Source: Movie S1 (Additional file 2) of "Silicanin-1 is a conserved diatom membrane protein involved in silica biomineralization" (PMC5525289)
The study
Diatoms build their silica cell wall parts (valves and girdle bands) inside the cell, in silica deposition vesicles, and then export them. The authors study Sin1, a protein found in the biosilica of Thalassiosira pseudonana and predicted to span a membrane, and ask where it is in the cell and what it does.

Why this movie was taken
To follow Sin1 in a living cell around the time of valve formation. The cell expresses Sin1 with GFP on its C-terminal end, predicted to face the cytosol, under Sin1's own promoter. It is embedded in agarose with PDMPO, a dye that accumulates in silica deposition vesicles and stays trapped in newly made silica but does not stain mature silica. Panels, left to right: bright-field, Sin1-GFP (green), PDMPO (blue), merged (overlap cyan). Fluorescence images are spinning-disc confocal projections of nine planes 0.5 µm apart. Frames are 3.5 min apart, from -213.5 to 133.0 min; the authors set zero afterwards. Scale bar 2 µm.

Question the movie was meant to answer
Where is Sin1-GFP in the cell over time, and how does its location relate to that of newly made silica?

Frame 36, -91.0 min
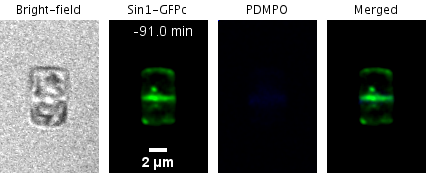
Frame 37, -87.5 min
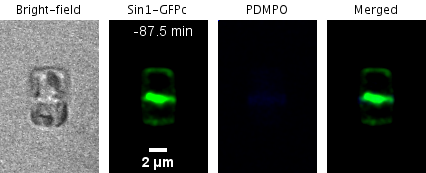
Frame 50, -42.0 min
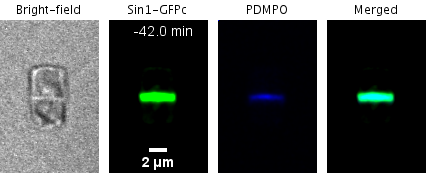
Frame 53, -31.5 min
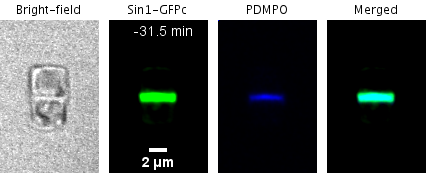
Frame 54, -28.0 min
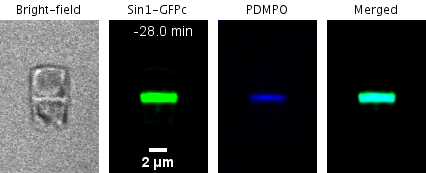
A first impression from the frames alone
Sin1 first crosses the whole plane as a thin line, then a shorter bright disc appears and widens within it. Seen: at -91 min a thin Sin1 line already reaches both flanks. At -87.5 min a much brighter, tilted, lopsided band fills only part of the width, with a dim line continuing to one flank. This band levels and widens until it spans the cell by about -42 min. Inference: two Sin1 structures may follow each other, first cleavage plasma membrane and then SDVs that start off-centre and expand beneath it. If so, the movie shows SDV birth and growth directly and gives an expansion rate. Golgi carriers lying over the plane could also cause the tilt and lopsidedness.

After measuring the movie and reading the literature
Silica-forming compartment starts small and spreads after division
In both diatom cells that could be checked, the tagged protein first marks the new boundary between the daughters, and within minutes a brighter patch covers part of it and spreads to nearly the full cell width; the original authors already reported this as the birth of the compartment that builds the new silica wall.

What cannot be tested comes first: there is no plasma membrane marker, no single optical section and no unclipped GFP, so which membrane carries each signal, and how fast the compartment grows, stay open.

A dividing diatom closes a membrane between its daughters and then, beneath it, builds in each a flat compartment (the silica deposition vesicle, SDV) where the new valve is cast. The first reader saw a line, then a shorter bright band that widens. That order holds in 2 of 2 independent cells, and the source paper already describes it.

In Movie S1 there is no band at -94.5 min. At -91 a Sin1-GFP line reaches both flanks. At -87.5 a thicker, saturated segment 2.26 µm wide sits within it, tilted 5 degrees. It does not widen by -84, then reaches 3.35 µm by -70 and levels. Slow growth afterwards, to 3.8-3.9 µm, could be brightening or cell widening. In Movie S2 an uneven line at -91.2 is followed by a patch at -87.4 that fills most of the width by -76. Movie S3 is the same recording as Movie S1.

Clipping can make a band look wider as it brightens. In Movie S2 that is excluded as the sole cause: one flank falls to 0.72-0.78 while nearer columns rise 1.9- to more than 3-fold. In Movie S1 the same test leans the same way but is not decisive. PDMPO widens from 1.67 to 2.78 µm between -77 and -42, which shows silica spreading in the one labelled cell and says nothing direct about the earlier GFP band. No trustworthy SDV expansion rate follows.

The best reading, about 0.8, is abutting plasma membranes first, then the paired valve SDVs. Tilt and lopsidedness probably come from docked Sin1 carriers: a bead lies beside the patch in both cells, but fusion was not seen.

The paper states adjacent plasma membranes at -91, an increase 'starting from the center' and 'expanding', valve SDV onset at -87.5 and full extension before noticeable silica. Fig. 4 draws it and prints the frames; Fig. S7 prints Movie S2. Nearest other work opened: radial SDV growth in S. turris and TpSAP3 beyond forming silica in T. pseudonana.

Only an off-centre start is left over. It survives changes of threshold in 1 of 2 cells, and a docked carrier explains it as well.

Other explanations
1. Carriers docked over the plane cause the tilt and lopsidedness. FOR: a bead just above the line at -91 and an upper-left bump in frames 37-40; in Movie S2 a bead abuts the patch at -87.4/-83.6 and stays under the band: 2 of 2 cells. AGAINST as the whole event: the band becomes nearly cell-wide and silica forms there. About 0.6 for the asymmetry, 0.1 for the whole event. Not testable without z planes.
2. A band that only brightens, widened by clipping. FOR: clipped core; the main-cell ratio test is not decisive. AGAINST: Movie S2 flank falls while the inner columns rise. About 0.1 for the fast phase; about 0.5 for the tail after -70.
3. More Sin1 in the new plasma membrane itself. FOR: no marker. AGAINST: the bright segment is first shorter than the line; silica later forms there. About 0.15.
4. Incomplete furrow ingression. FOR: an uneven line at -91.2 in Movie S2. AGAINST: signal reaches both flanks before the patch in 2 of 2 cells. About 0.05.

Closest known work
PMC5525289 (source, opened): same cell, frames and reading; lacks a width curve and says 'from the center'. Nearest result.
PMC9886994 (opened): S. turris valve silica starts at the apex and advances radially and the SDV expands with it; another species, plasma membrane dye and cryo-ET, and early SDVs extend only as far as the silica.
PMC5647440 (opened): T. pseudonana TpSAP3-GFP, an SDV-associated protein, extends beyond forming silica; different cells at different stages, no time course of one SDV.
PMC3000822, PMC6599040, PMC11385223: not opened, abstracts only.
Left as new: only a possible off-centre start, robust to threshold in 1 of 2 cells.

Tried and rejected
GFP half-maximum width: impossible, green is clipped. A check widths included a panel border and scale-bar text; redone in a check. The 'green-equivalent' PDMPO columns of a check used a wrong panel spacing (128 instead of 109); widths are unaffected and positions were redone in a check. PDMPO widths of frames 36-38 are noise (1.4-2.9 µm) and frames 39-44 are not monotonic (1.56-2.22 µm). My earlier claim that the patch starts off-centre in both cells failed the threshold check and is withdrawn for the main cell. My earlier use of PDMPO as evidence for the widening of the GFP band is also withdrawn. The raw flank argument for the main cell was partly a 1 px shift, replaced by the registered test. Movie S3 was rejected as a repeat.

